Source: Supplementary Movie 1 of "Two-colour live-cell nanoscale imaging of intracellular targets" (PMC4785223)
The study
The authors test a pair of membrane-permeable dyes, SiR and ATTO590, attached to Halo- and SNAP-tagged proteins, for two-colour STED super-resolution imaging inside living cells, using markers of several organelles.

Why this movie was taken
It is the first organelle pair tested, in a living COS-7 cell (monkey kidney, fibroblast-like) with no drug treatment. Magenta is Halo-Sec61β labelled with SiR, marking the endoplasmic reticulum (ER); green is SNAP-OMP25 labelled with ATTO590, marking the outer mitochondrial membrane. Single panel, both colours merged, scanned line by line in turn at 37 °C. One two-colour frame about every 2 s; 30 frames, clock 00:00 to 00:58 (min:s). Field 10.24 × 10.24 µm, 20 nm pixels, scale bar 2 µm. The frames were corrected for bleaching and deconvolved, so brightness and noise over time partly reflect processing.

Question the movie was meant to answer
How are the ER and mitochondria arranged relative to each other, and how do their shapes and positions change, if at all, over about one minute?

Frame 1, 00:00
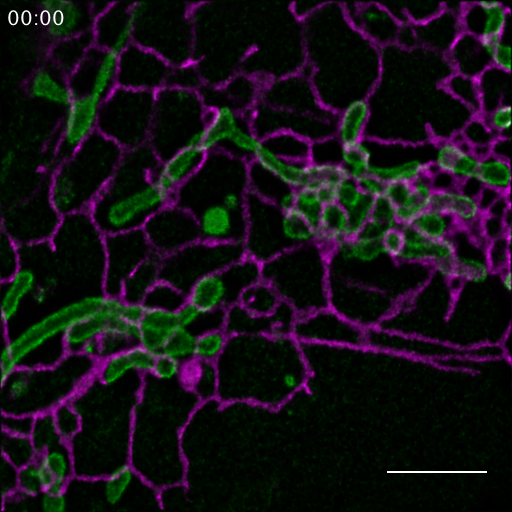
In this flat part of a COS-7 cell, the ER spreads as a polygonal network of narrow tubules joined at three-way junctions, with mitochondria threaded through it. Sec61β reports ER membrane and OMP25 the mitochondrial outer membrane, so many mitochondria appear as bright rims around a dimmer interior, the matrix and inner membrane being unlabelled. In other work, motors and growing microtubule tips pull and slide ER tubules, which fuse into new junctions, while mitochondria move, divide and fuse. Tethers hold the two organelles 10–30 nm apart at contacts that support lipid and calcium exchange and often mark mitochondrial division sites. The movie asks how much of this arrangement changes within a minute.

At the start, the network is open, with few sheet-like patches and some tubules that appear to end freely. Mitochondria range from long tubules to short rods and rounded profiles. One dense cluster is laced with ER, including a ring of ER around one small profile; elsewhere tubules run alongside or across single mitochondria. Such overlap shows close apposition, but cannot prove tethering at this resolution. A compact, evenly filled OMP25 body sits apart, perhaps a mitochondrial fragment or another compartment. The nearly empty corner probably lies beyond the ER's edge.

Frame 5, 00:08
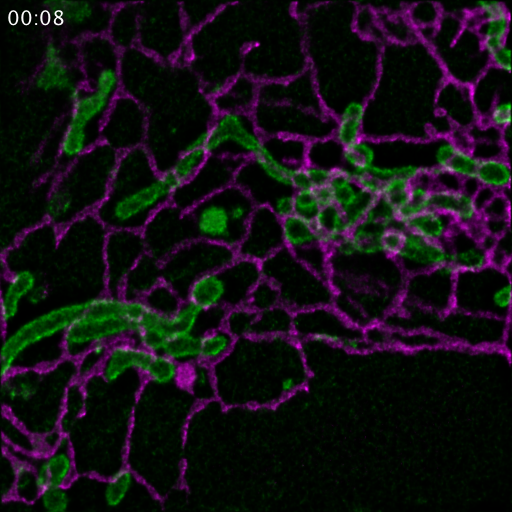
The ER is rewiring within seconds while most mitochondria hold their places, so the two organelles move on different timescales. A new tubule links the left side of the mitochondrial cluster to a junction below it. The paired tubules bordering the sparse corner close over about half their length at 00:02 into a band about 0.4 µm wide, part slightly at 00:06, and are a single strand there by 00:08, with a short gap left between them farther along. A free-ended branch about 1.2 µm long extends into that corner at 00:06 and is gone by 00:08, so this is accessible cytoplasm. Motors or growing microtubule tips probably pull these tubules out, and membrane tension retracts those that fail to fuse.

The cluster keeps its layout, including the ER ring around one small profile, which is consistent with tethering or simple crowding. One mitochondrion does change: by 00:02 its long tapered tail has shortened by more than 1 µm, leaving a blunt end, through recoil or an unseen break. A slender OMP25-positive structure also crosses from the corner to the paired ER tubules at roughly 0.7 µm/s, a speed that suggests motor-driven transport along a microtubule.

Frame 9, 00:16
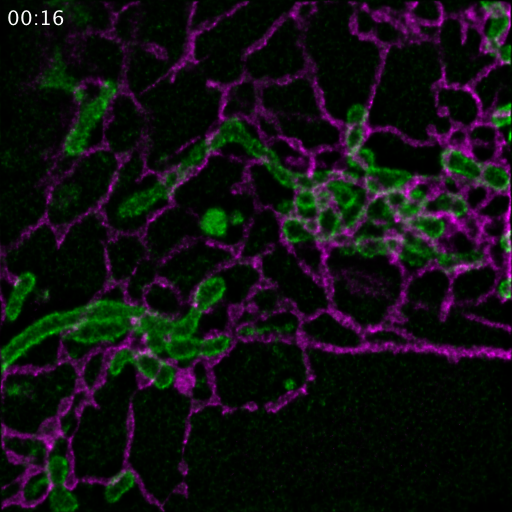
The ER keeps remodelling within seconds while most mitochondria stay anchored. The paired tubules along the sparse corner come together over most of their length by 00:10 and stay so through 00:16, more lasting than their earlier approach; lateral sliding or zippering would explain this, though membrane fusion is not resolved. Above the bent mitochondrion, a straight tubule replaces a curled free end and reaches the tubule above. Just below that mitochondrion, another tubule disappears, probably by retraction, leaving a larger gap.

The slender OMP25 structure ends its fast run by 00:10 and remains between ER tubules near a mitochondrial tip. That stop suggests motor release or capture at a contact, but no fusion is visible.

Below the long mitochondria, a curved mitochondrion gains a gap where ER crosses it. ER-marked constriction precedes division in other work, so this may be fission, but bending out of focus could look the same; later separation of the pieces would support division.

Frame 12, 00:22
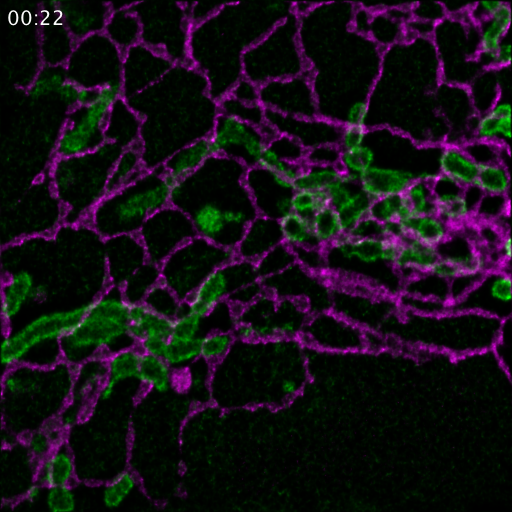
The ER closes gaps below the mitochondrial cluster and gains a broader membrane element there, while the cluster keeps most of its layout. By 00:18 a tubule that ended freely at 00:16 runs on for roughly a micrometre to the neighbouring network, past another blunt tubule end, and in the upper-left network a thin straight tubule, free-ended at 00:16, gains its second anchor. Capture and membrane fusion would explain both, although fusion is not resolved. Faint segments already lay along much of the first path from 00:04, so ER moving into focus may contribute there. A band about 2 µm long and 0.4 µm wide strengthens abruptly from faint haze at the same time; it could be a small sheet or tightly packed tubules, assembling there or moving into focus. By 00:22 another branch enters the sparse corner, and the paired tubules bordering it have partly reopened, so their zippering was reversible.

The suspected mitochondrial fission loses support: the two pieces have not moved apart, and their outer membranes now meet closely. By 00:22 the left piece also sends out a thin process about 0.4 µm long. Around the bent mitochondrion, blurred rims and sharper ER suggest a small focal shift, so newly distinct tubules there need not be new growth.

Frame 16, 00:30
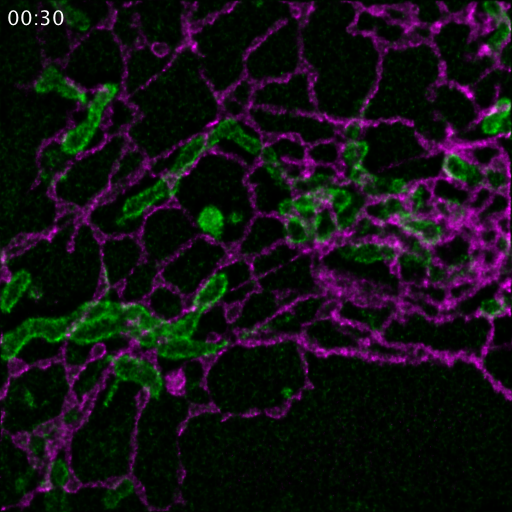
The ER continues to exchange connections while the mitochondria, keeping largely fixed neighbours, begin to put out thin processes. In the upper-left network, one junction comes apart: a tubule with a hollow swelling loses its link and by 00:30 looks like a small loop, while another tubule leaves a free end. The thin straight tubule anchored at 00:18 still spans the area, so connectivity shifts without a collapse of the network. Membrane tension probably drives the withdrawal. Below the cluster, the ER band broadens and looser tubules give way to diagonal links, but the band is still too dense to tell a sheet from packed tubules.

The gap suspected to be fission is gone: from 00:24 that curved mitochondrion has a continuous outline, so a bend out of focus or a non-scissile constriction fits better than completed division, though refusion remains possible. Its left process reaches about 0.5 µm. Nearby, a rounded mitochondrial end becomes a taper between 00:26 and 00:30, and by 00:30 the long mitochondrion sends a thin OMP25 process about 0.6 µm along an ER tubule. In other work, including on COS-7 cells, KIF5B draws such tubules from mitochondria, mostly at ER contacts (PMC7478960); that fits here, but no motor is labelled.

At 00:24 the bent mitochondrion's rims sharpen as several cluster mitochondria fade; this simultaneous change suggests a focal shift, not mitochondrial loss.

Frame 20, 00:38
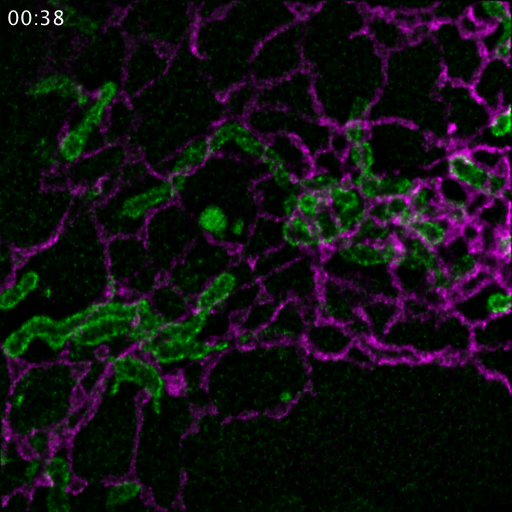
The dense ER band below the mitochondrial cluster opens within seconds, while the mitochondria beside it keep their positions. By 00:32 its even Sec61β signal breaks up into tubules with gaps; by 00:34 they form open polygons, and links keep changing through 00:38. Loosely packed tubules spreading apart, or a short-lived sheet converting to tubules, would explain this. Part of the band could have left focus, but the neighbouring mitochondria and ER stay visible, so focus alone is unlikely. The paired tubules beside the sparse corner gather into a broad, filled band near 00:34, then part again over half their length by 00:38, so this close pairing is repeatedly made and undone.

In the upper-left network, the thin straight bridge keeps both its attachments while a neighbouring tubule ends freely in a hook. The thin mitochondrial process running along an ER tubule reaches about 0.8 µm at 00:32, then shortens to about 0.5 µm by 00:38, so it extends and withdraws within seconds. The curved mitochondrion shortens its left process while its blunt right end is drawn into a thin tip near an ER tubule, probably by pulling. No mitochondrial division or fusion is evident.

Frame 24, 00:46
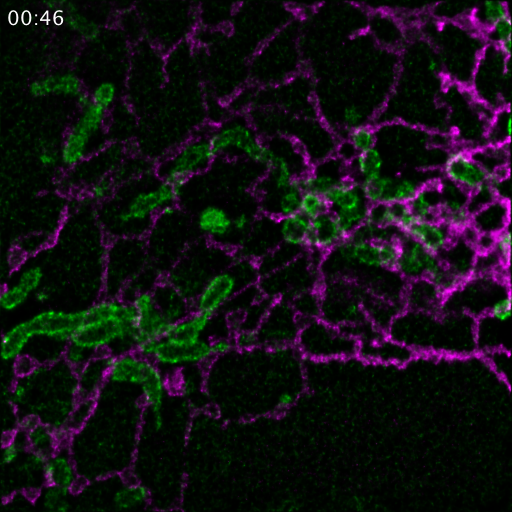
The ER makes and breaks links within seconds, while the mitochondria change shape with little net travel. Below the cluster, a free-ended tubule reaches the strand beneath it by 00:40, and the junction persists to 00:46, as expected if the membranes fused. To its right, paired diagonal tubules gather into one thick strand, which loses its link to the junction below by 00:46. In the upper-left network, the thin bridge lets go of its lower anchor by 00:44, after about 25 s, and recoils to a stub about 0.7 µm long, as expected of a tubule under tension. The paired tubules along the sparse corner are one strand over half their length, but a gap about 1 µm long remains between them at 00:46, so zippering is only partial.

The mitochondrial process along the ER tubule is gone by 00:40, and the curved mitochondrion's left process by 00:44, so both were transient. Its right tip instead lengthens by about 0.3 µm, probably through pulling. The long left mitochondrion loses its kink. The upright mitochondrion above the cluster stays beaded, as it was at 00:30, and by 00:46 the upper-left rod has a narrowed neck. These could be constrictions or focal tilt; neither shows separated daughters, so division is not established.

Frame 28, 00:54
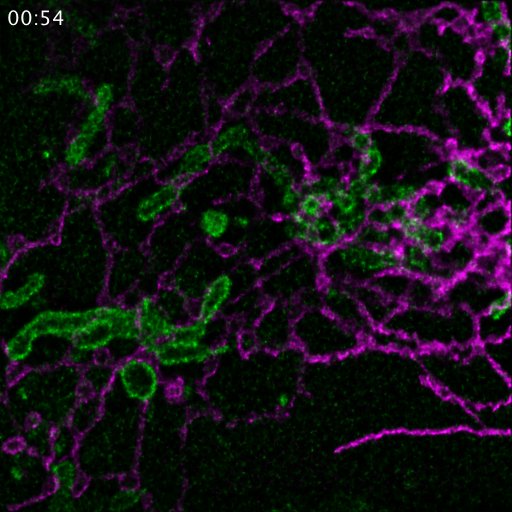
The ER makes its largest advance yet into the sparse corner. By 00:48 two free-ended tubules have entered it. The upper already spans at least 2.5 µm that was empty at 00:46, more than 1.2 µm/s if it grew in lengthwise. The lower extends about 2.4 µm further by 00:54, in bursts reaching roughly 0.7 µm/s. Those paces favour motor-driven sliding along microtubules, the main form of ER motility in cultured cells (PMC7090928), over pulling by a growing microtubule tip, which is usually slower. The upper advances until 00:50, pauses, then loses over 1 µm by 00:54, probably recoiling under membrane tension after losing its hold. A thin tubule now links the lower one to the paired tubules at the margin, so the network begins to enclose new polygons.

The curved mitochondrion becomes a round profile about 0.6–0.7 µm across between 00:52 and 00:54. Its thin tip grows faint, but a weak thread still leaves the rounded body, so complete loss of the tip is not what lets it round. Reduced pull, local swelling, light-induced stress or curling into a ring are possible. Its neighbours keep their shapes, arguing against a cell-wide response. The upper-left rod's neck has smoothed out without separation, weakening the case for division there.

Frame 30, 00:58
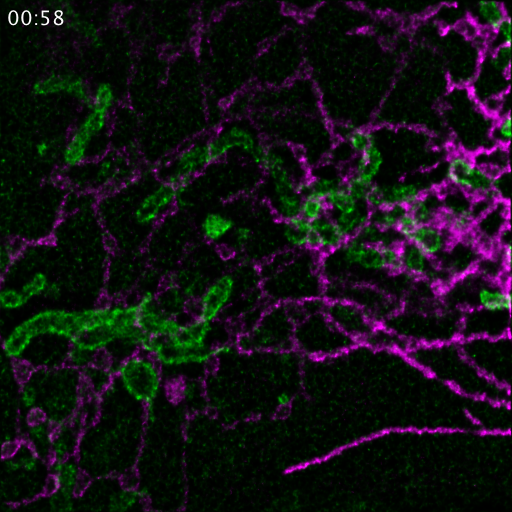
The ER keeps advancing into the sparse corner, but its new connections there are still being swapped. The lower free-ended tubule extends another 1.1 µm or so, slowing from about 0.35 to 0.2 µm/s. This slower pace is also within reach of a growing microtubule tip. The thin link from this tubule to the margin breaks by 00:56, leaving a short stub, while the upper tubule becomes continuous with the margin. Its earlier recoil therefore did not lead to complete withdrawal, and the new polygon partly opens again.

By 00:58 a smooth arched tubule crosses the network below the cluster. Its sudden appearance suggests sliding or a focal change rather than growth alone. ER right of the cluster becomes more sheet-like, although fading elsewhere leaves focus a possibility. In the lower-left ER, hollow swellings of about 0.3–0.5 µm stand out, perhaps dilated tubules.

The rounded mitochondrion narrows toward its thin thread, still about 0.4 µm long beside an ER tubule, consistent with continued attachment or pulling. The short left mitochondrion narrows without separating. Over the minute, then, ER connections turn over while most mitochondria keep their neighbours, with no division established.

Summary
In this flat part of a COS-7 cell, ER tubules form a tensed, fluid network in which mitochondria sit as slower, embedded bodies. Tubules probably extend by motors or microtubule tips, join where they meet, and recoil when they lose hold, so the network rewires without collapsing. The paired tubules beside the sparse corner closed by 00:08–00:16, partly reopened by 00:20 and stayed only partly joined afterwards. A thin bridge in the upper-left network was anchored at 00:18 and let go by 00:44. A dense ER band came into view below the mitochondrial cluster at 00:18, partly perhaps by focus, then opened into polygons (00:32–00:38). From 00:48 to 00:58 a free-ended tubule advanced over 3 µm into the corner.

Most mitochondria kept their neighbours, perhaps through tethers, crowding or cytoskeletal anchoring, but several changed shape. A long tail shortened by 00:02, and a slender OMP25 structure moved at about 0.7 µm/s until 00:10. Thin processes then came and went: two on a curved mitochondrion (from 00:22 and 00:36) and one along an ER tubule (00:30–00:38). The curved mitochondrion rounded at 00:52–00:54. No division or fusion was established.

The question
The movie answers this partly. The arrangement is clear: mitochondria thread through a tubular ER network that crosses, borders and, in the cluster, encircles them (00:00, 00:16). Over a minute, ER connections and positions turn over within seconds (compare 00:16, 00:30 and 00:46; corner advance by 00:58), whereas most mitochondria stay within about 1 µm and mainly bend, taper, extend thin processes or round. Much of the overlap outlasts ER rewiring.

The movie does not show tethering, since contact gaps of 10–30 nm are below its resolution, nor whether ER constricts or pulls mitochondria. Focal shifts around 00:18–00:24, and the patchy ER fading and noise late on, leave some appearances and losses uncertain.

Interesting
1. ER tubules enter the sparse corner fast (00:48–00:58): one spans 2.5 µm within a frame, another advances in bursts of up to 0.7 µm/s. This suggests motor-driven sliding along existing microtubules, with pulling by growing tips possible in the slower phases. I am confident of the extension, moderately of the mechanism. Label microtubules and EB1, image faster, then inhibit kinesin-1 or depolymerise microtubules.

2. Mitochondria put out thin processes of 0.4–0.8 µm, one lying along an ER tubule for about 8 s (00:30–00:38), and the curved mitochondrion later rounds while a faint thread persists. The processes resemble KIF5B-driven tubulation at ER contacts (PMC7478960); the rounding could be reduced pull, local depolarisation or curling into a ring. The shape changes are clear; the causes are open. Deplete KIF5B, combine a membrane-potential dye with z-stacks, and vary the light dose.

3. ER in the left half changes from mostly smooth tubules (00:00) to hollow swellings and ring-like profiles of about 0.3–0.5 µm, first visible by 00:14 and prominent at 00:46–00:58. This may be tubule swelling or early vesiculation, possibly light stress, or loops seen end-on as signal falls. The change is clear; confidence in its cause is low. Compare low-dose imaging, and use a luminal ER marker with photobleaching recovery to test continuity.

